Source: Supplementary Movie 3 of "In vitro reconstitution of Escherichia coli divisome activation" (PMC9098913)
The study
The authors put purified E. coli cell division proteins on glass-supported lipid bilayers, without cells, and image them by TIRF microscopy. They compare wild-type FtsA, which links FtsZ filaments to the membrane, with the mutant FtsA R286W, known from earlier work as hyperactive.

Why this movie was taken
It is the R286W part of a titration of FtsA at constant FtsZ (1.25 µM); wild-type FtsA is in a separate movie. Four columns, left to right: 0.1, 0.2, 0.4 and 0.8 µM FtsA R286W. Top row (grey): Alexa488-FtsZ, which forms treadmilling filaments with ATP and GTP. Bottom row (cyan): Cy5-FtsA R286W in the same column's experiment. Brightness reports labelled protein at the membrane. Scale bars 5 µm. Frames were acquired every 2 s; the clock, printed in the top left panel only, runs from 00:00 to 10:26 min (read as min:s). The file has 193 frames, fewer than 2 s steps would give, so the spacing of frames in the file is unsure.

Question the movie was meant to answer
How is FtsA R286W distributed on the membrane relative to FtsZ, and does this depend on its concentration?

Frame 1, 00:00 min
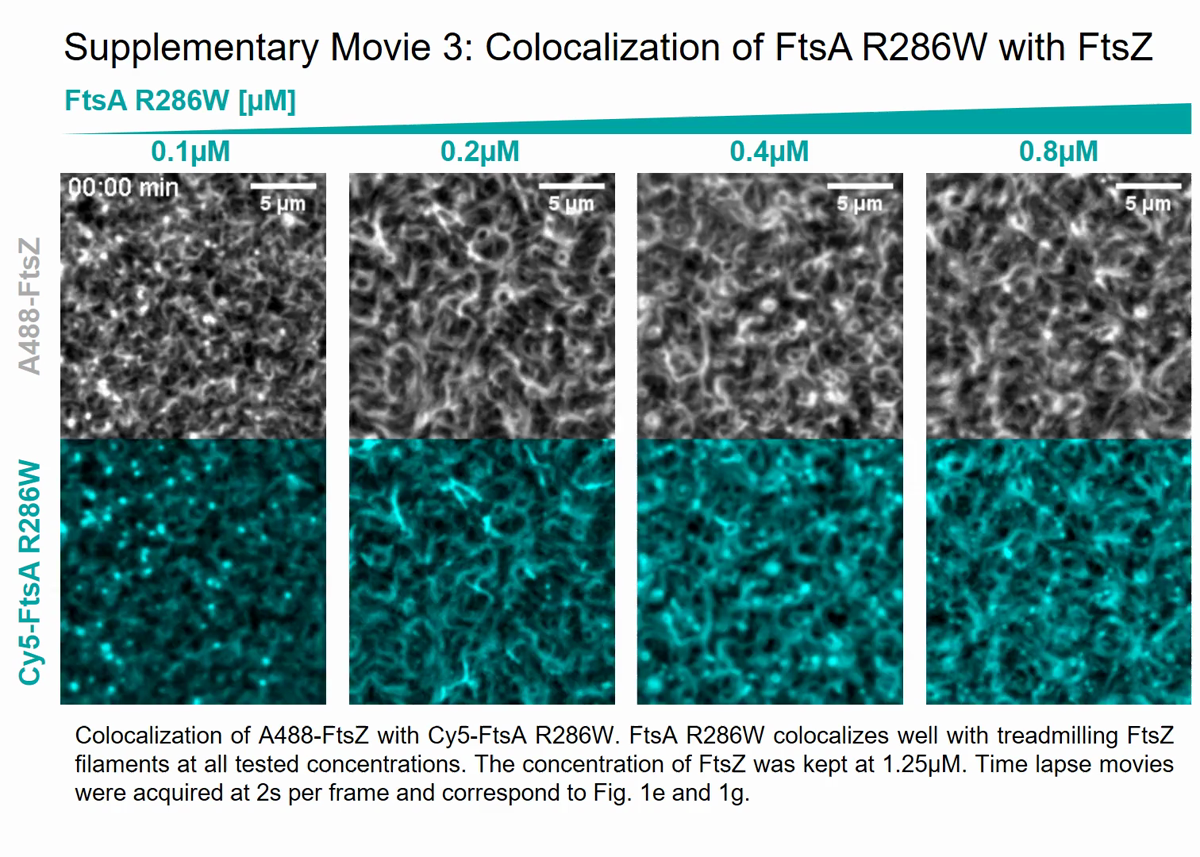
FtsZ, a tubulin relative, polymerises with GTP into filaments that cannot bind lipid themselves. FtsA, an actin-like ATP-binding protein, anchors them: its C-terminal amphipathic helix inserts into the bilayer while it grips FtsZ's C-terminal tail. FtsZ treadmills, adding subunits at one end and losing them at the other, so any anchor that follows it must keep detaching and rebinding. In other work, R286W weakens FtsA self-interaction, turns its closed minirings into short arcs and lets cells divide without some normally essential partners (PMC5832921), probably because less self-assembled FtsA is freer to bind partners. The titration asks whether this mutant stays on FtsZ filaments or spreads over the membrane as its supply rises.

FtsZ is already assembled on all four membranes at clock zero, so its initial recruitment is not captured. FtsA R286W already lies on FtsZ in every column. The two images are displaced by a fixed amount (about 0.4 µm at 0.1 and 0.4 µM, 1.5 µm at 0.2 µM); with that allowed for, their patterns correlate at 0.86 to 0.95. At 0.1 µM, FtsZ forms a fine mesh with bright clusters, and FtsA shows puncta on FtsZ-rich spots over the same faint mesh. From 0.2 µM, both form longer curved bundles and micrometre-sized rings. FtsA leaves the same gaps as FtsZ even at 0.8 µM, arguing against a uniform coat. Treadmilling cannot be judged from one frame.

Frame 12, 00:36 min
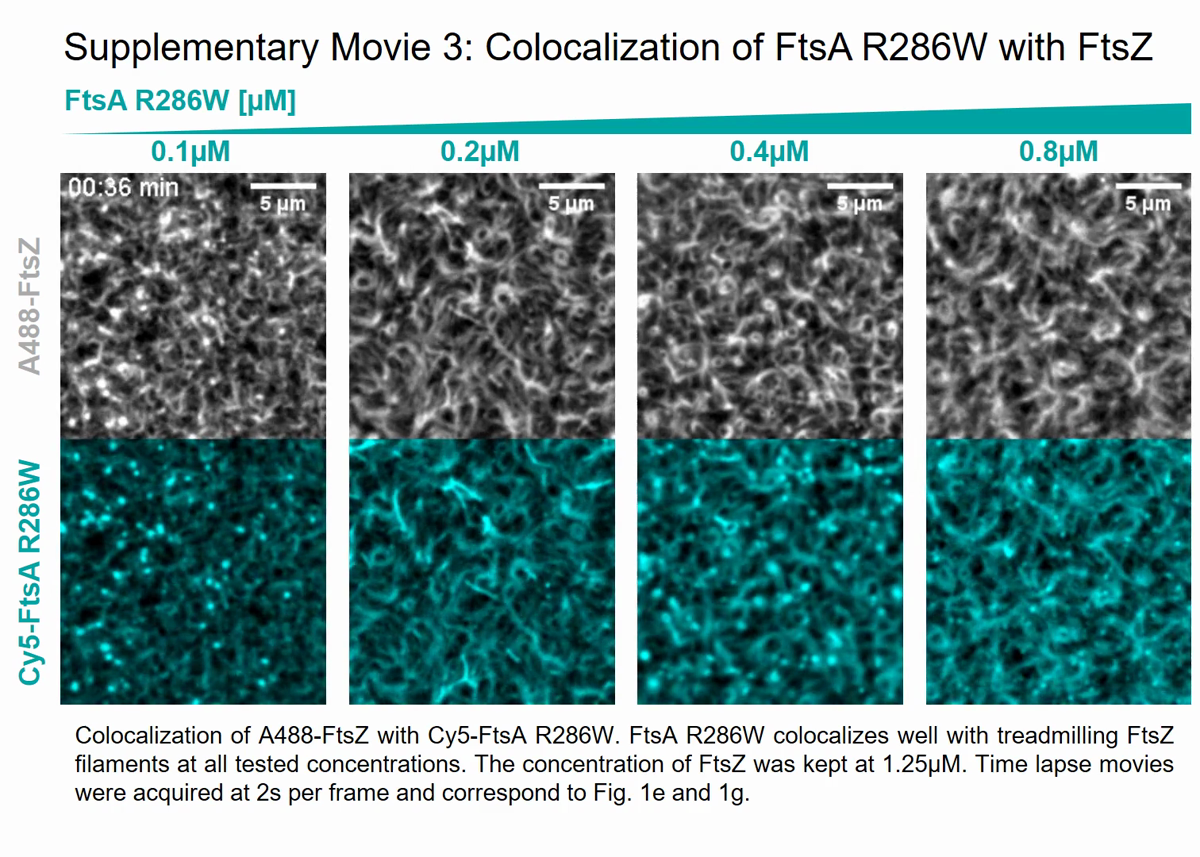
FtsZ is remodelling its network while staying at the membrane, and FtsA R286W is remodelled with it. Over 36 s, arcs and loops change shape or give way to new ones, consistent with treadmilling, although no filament's growing end can be followed here. At 0.4 µM, FtsZ now shows many small rings. At 0.8 µM it forms swirling bands, which a brief loss of focus a few seconds earlier makes look broader, and a compact ring becomes recognisable among them. FtsA traces the bands, a large arc and the ring alike, so the anchor probably detaches and rebinds as FtsZ reorganises instead of holding an old pattern.

Not everything turns over visibly. At 0.2 µM several thick bundles stay in place in both proteins while finer loops around them change; their subunits may still be exchanging. At 0.1 µM many FtsA puncta also persist within a shifting FtsZ mesh, with FtsZ usually concentrated on them, perhaps as stable clusters. FtsA at 0.4 µM looks spottier than FtsZ, partly from focus and partly because it too has lasting bright puncta, but its fainter threads still follow the FtsZ rings.

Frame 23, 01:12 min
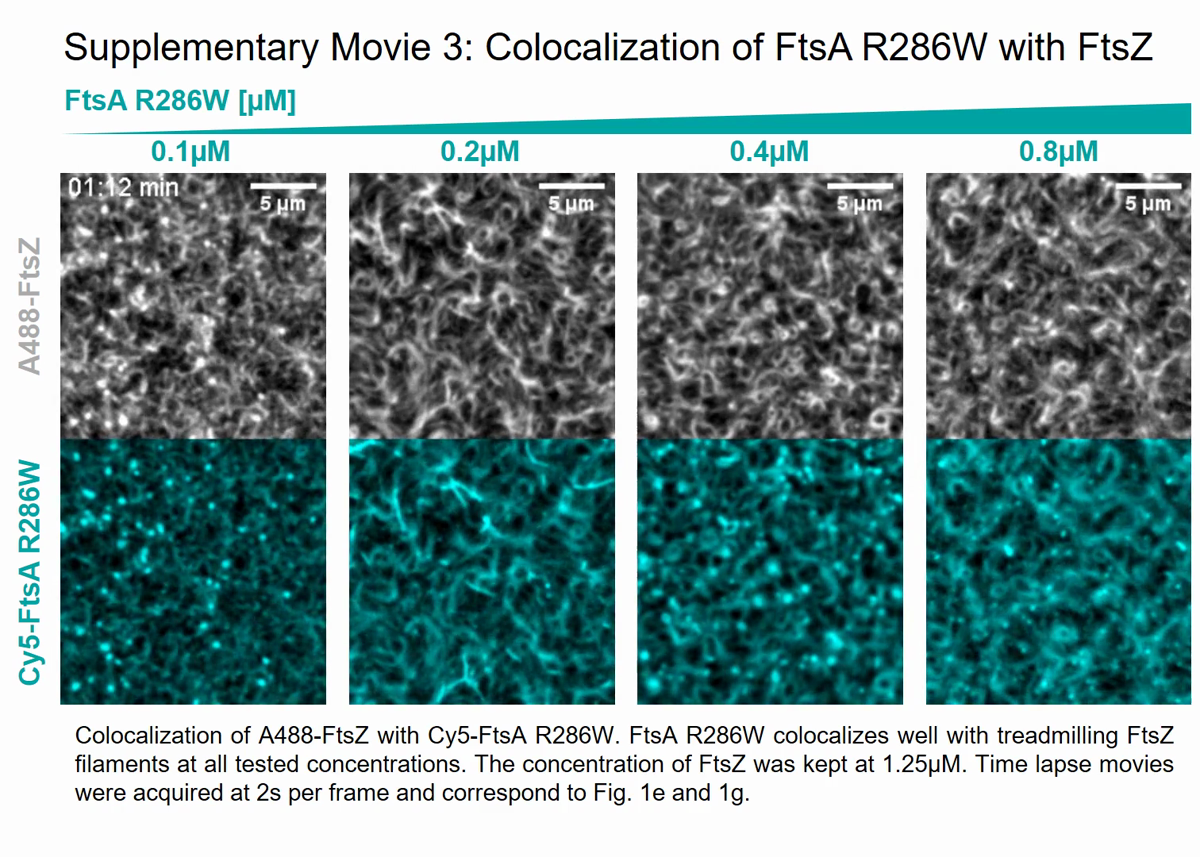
FtsZ keeps rebuilding its filament network, and FtsA R286W follows that rebuilding in every column. At 0.8 µM, the broad FtsZ arc present at 00:36 has been replaced by finer swirls, and its FtsA counterpart has gone too, while the compact ring nearby is now sharply outlined in both. This supports an anchor that leaves as its filaments disassemble and binds elsewhere, although filaments sliding sideways with FtsA attached could look similar. At 0.4 µM, FtsZ rearranges its small rings, and the bright one near the edge of the field carries a matching FtsA ring.

The pace differs between membranes. After 72 s the FtsZ pattern still correlates with its starting layout at 0.74 at 0.2 µM, but at 0.48, 0.45 and 0.34 at 0.4, 0.8 and 0.1 µM. Thick bundles holding their positions account for much of the persistence at 0.2 µM, so overlap alone does not prove rapid exchange there. At 0.1 µM, FtsZ opens a sparse patch while many FtsA puncta stay put; FtsA is thin in that patch too. With so little anchor, FtsZ probably has few attachment points and covers the membrane less evenly.

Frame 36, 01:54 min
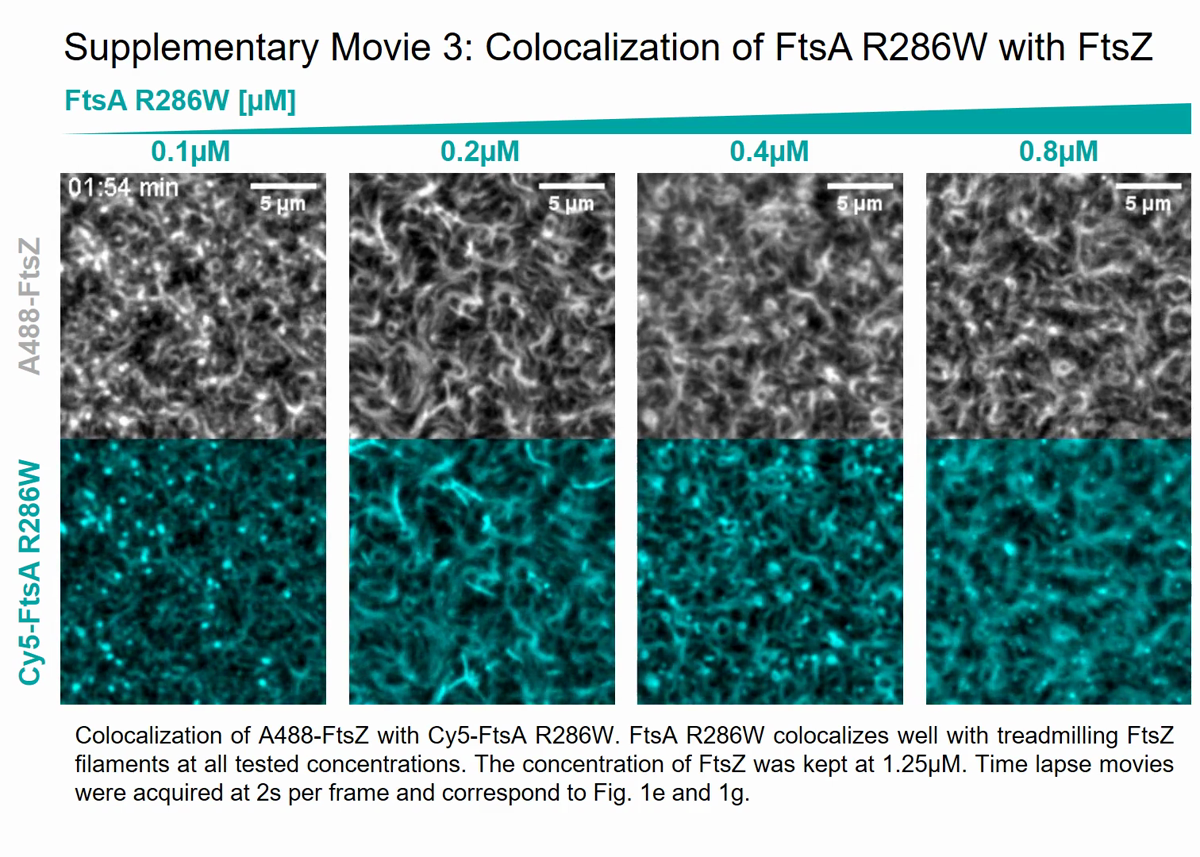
FtsZ goes on rebuilding its filaments, and FtsA R286W at 0.4 µM now resolves into filaments too. Its blurred spots give way to small rings and short curved threads between remaining puncta, the same layout as the FtsZ network. The match between the two proteins is as good before as after, and FtsA sharpens while FtsZ turns hazier, so this is a focus change, not FtsA reassembling.

At 0.8 µM, FtsZ gathers into coarser, wavy bundles separated by elongated gaps, and FtsA is depleted in the same gaps. Even at its highest supply, then, the mutant sits where FtsZ is. The ring near these bundles remains closed in both.

At 0.2 µM the thick bundles, including a Y-shaped fork, persist in both proteins while finer filaments rearrange. Beside a straight rod rich in FtsA, FtsZ curls an arc toward closure, and FtsA lies along that arc. At 0.1 µM, FtsZ remodels around largely persistent FtsA puncta, on which it stays concentrated, favouring a longer-lived minority of FtsA–FtsZ clusters alongside a filament-bound pool that turns over.

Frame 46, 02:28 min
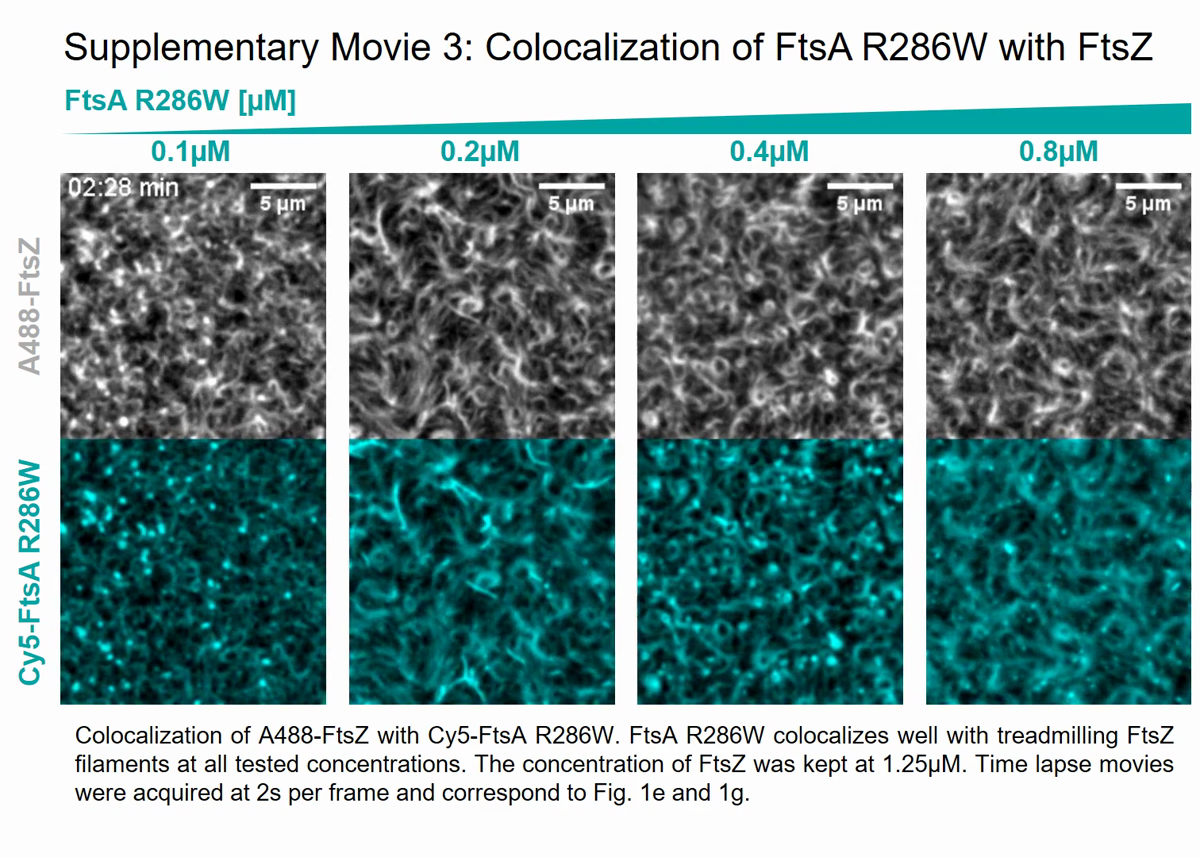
FtsZ at 0.2 µM closes a micrometre-sized ring against a straight, FtsA-rich rod, and FtsA R286W draws the same ring. The arc that was curling there around 01:54 is a closed loop by 02:28 in both proteins. Intrinsically curved filaments growing on a flat membrane would close this way, and the anchor must have bound along the new arc as it grew.

Elsewhere FtsZ continues to rewrite its network without thinning overall, as expected if filament loss is balanced by new assembly. At 0.8 µM the coarse wavy bundles present at 01:54 have given way to finer curls, and the elongated gaps have filled in both proteins together. In a related reconstitution with wild-type FtsA, filaments treadmill at about 50 nm per second (PMC6917738), which would advance them some 1.7 µm in 34 s, enough to redraw loops this size. At 0.4 µM FtsZ is crisp again and shows many rings, which supports focus, not filament loss, as the cause of its earlier haze.

The slow structures contain both proteins. At 0.2 µM FtsZ outlines the persistent FtsA bundles, and at 0.1 µM a short row of FtsA puncta carries matching FtsZ spots. Their internal exchange remains unseen.

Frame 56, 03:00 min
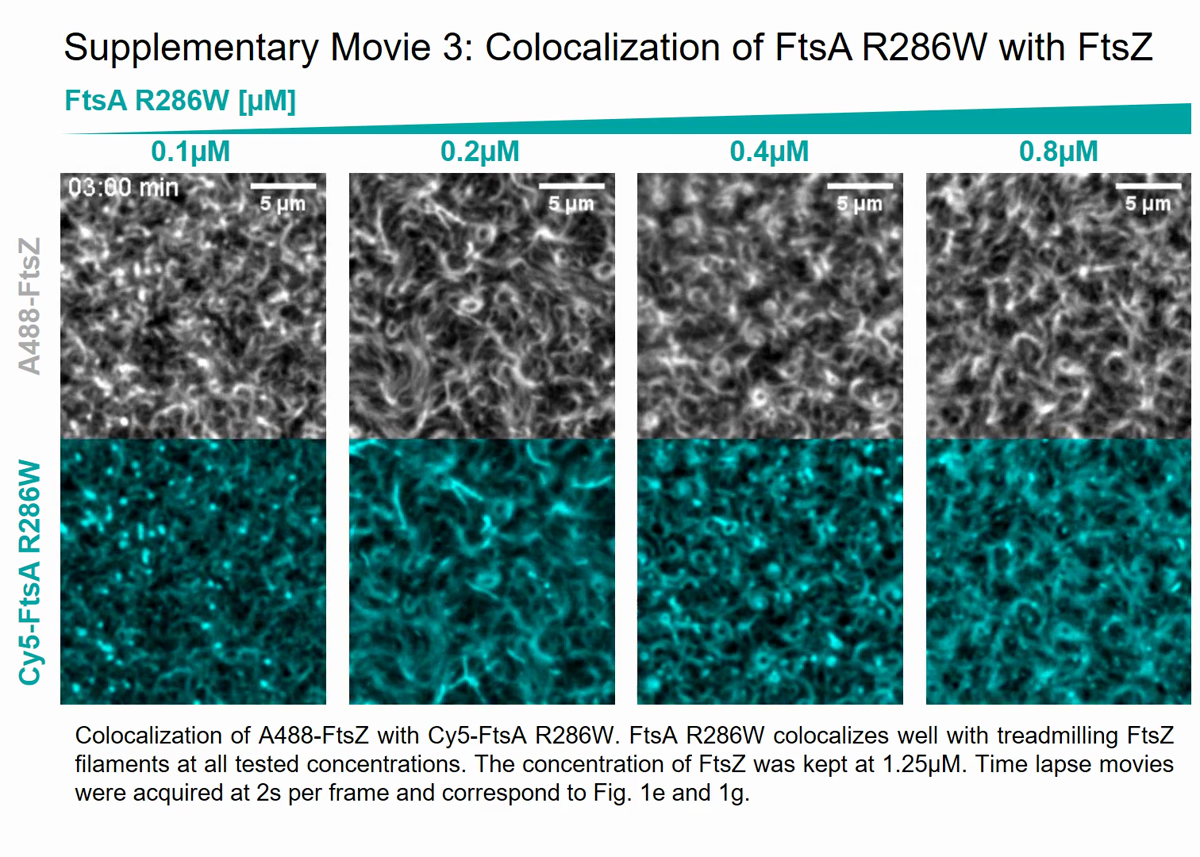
FtsZ keeps reorganising while FtsA R286W stays on its filaments, now most crisply at 0.8 µM. There FtsA resolves into fine threads, curls and small rings separated by dark gaps, the same layout as FtsZ. This sharpening comes within about 8 s just after 02:28 and then holds, while the match to FtsZ hardly changes, so it is better focus, not new FtsA assembly or the clearing of a diffuse pool.

At 0.4 µM one bright, micrometre-sized ring stands out in both proteins, FtsA riding on curved FtsZ filaments. At 0.2 µM the newly closed ring persists in both while FtsZ around it redraws its broad swirls. In a related reconstitution single FtsZ subunits stay in filaments only about 7 s (PMC6917738), so such a ring probably lasts because filaments treadmill around it, adding and losing subunits within the same circle. That circulation cannot be judged from these few frames.

At 0.1 µM FtsZ loses several bright clusters and forms a more even, fine mesh. In the row of paired puncta, one spot has lengthened into a short rod in both proteins, so these sites can grow as well as persist.

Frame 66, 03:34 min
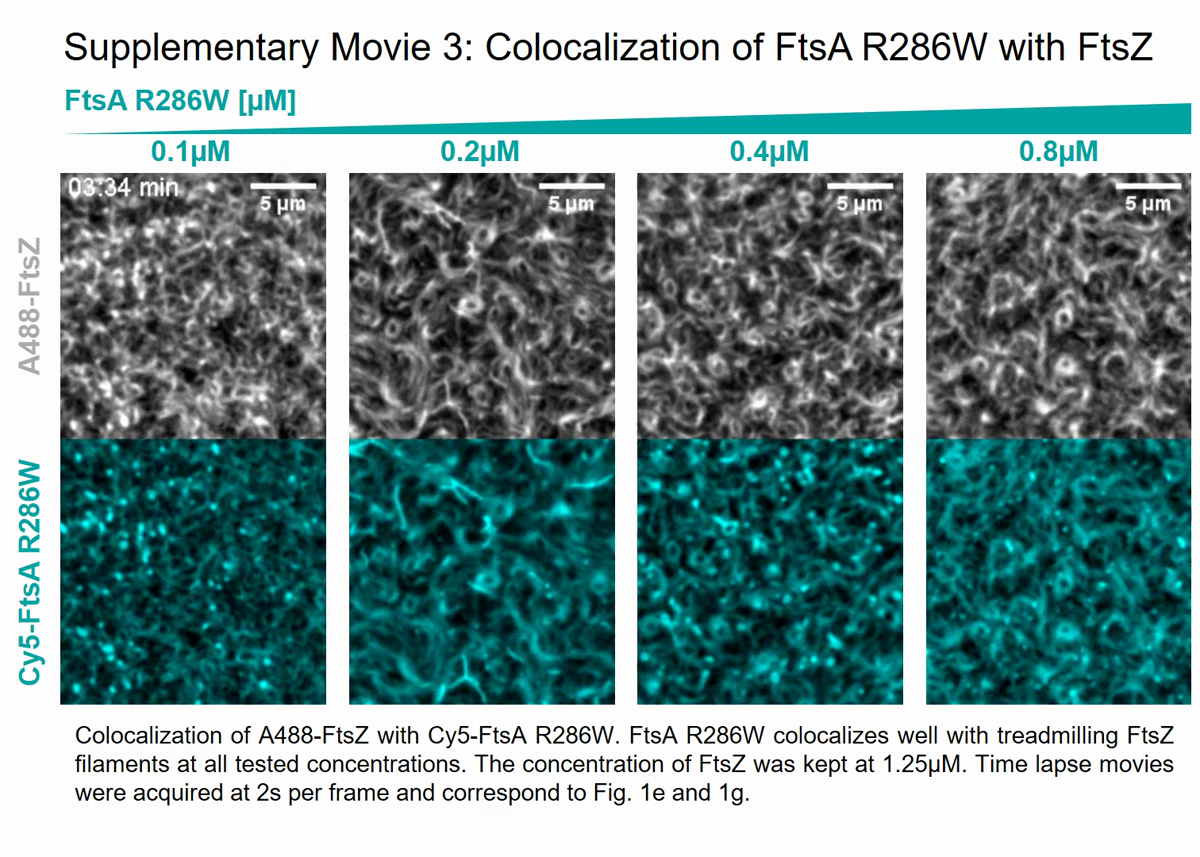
FtsZ is curling into more closed rings at 0.8 µM, and FtsA R286W adopts the same layout. Over 34 s FtsZ arcs give way to several round loops, which FtsA also outlines; they join the compact ring that has kept its place there for nearly three minutes. Intrinsically curved filaments that keep growing on a flat membrane would probably close this way. Because FtsA was already sharp before the change, the shared redrawing is a real relocation with the filaments, though sliding of both proteins together remains possible.

At 0.2 µM the ring and the fork persist in both proteins while FtsZ loosens the broad swirl beside them, so fast and slow structures coexist on one membrane. At 0.1 µM FtsZ again concentrates into bright clusters beside a sparse patch, where FtsA is thin as well, so the more even mesh at 03:00 was only temporary; the paired puncta and short rod remain. FtsZ at 0.4 µM blurs and then sharpens with focus, revealing its ring-rich network largely intact.

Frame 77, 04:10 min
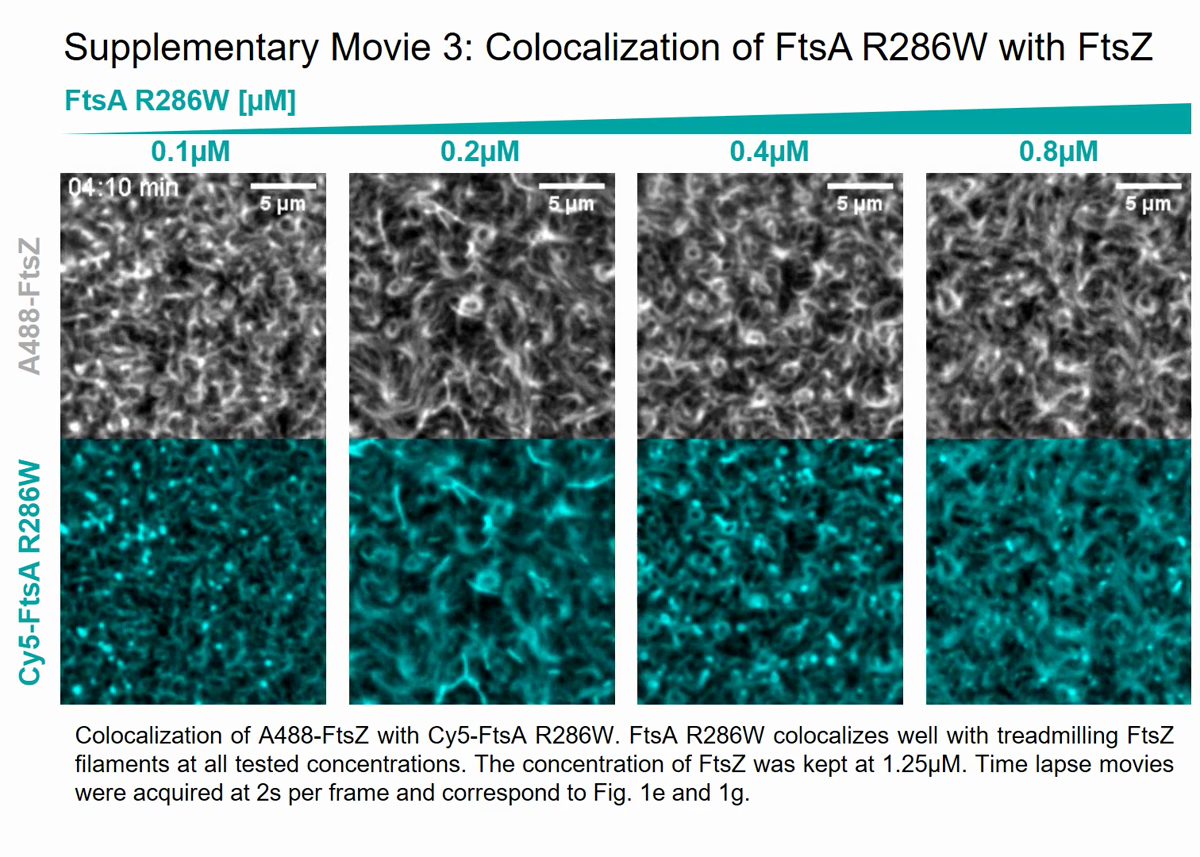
FtsZ at 0.8 µM anchor opens most of the rings it had closed by 03:34 but keeps one. Most become shorter, finer curls within 36 s, and FtsA R286W loses the same rounded outlines. The compact ring in place since about 00:40 thins on one side yet stays recognisable in both proteins. Ring lifetime therefore varies on one crowded membrane, perhaps with how many filaments share the track. At 0.2 µM the ring, the curved bar and the fork also remain in both proteins; thicker, more laterally bundled filaments would probably change shape more slowly.

At 0.1 µM, FtsZ trades much of its clustered mesh for distinct short filaments and covers the former sparse patch, so low anchor supply leaves that area usable, just intermittently occupied. FtsA forms faint threads on the same filaments between its lasting puncta, so the mutant decorates filaments even at its lowest concentration; sharper focus helps reveal this.

At 0.4 µM, FtsZ keeps its ring-rich pattern while a gap opens beside several rings. FtsZ there falls to about a fifth of the average and FtsA to a third, deepest just after 04:00.

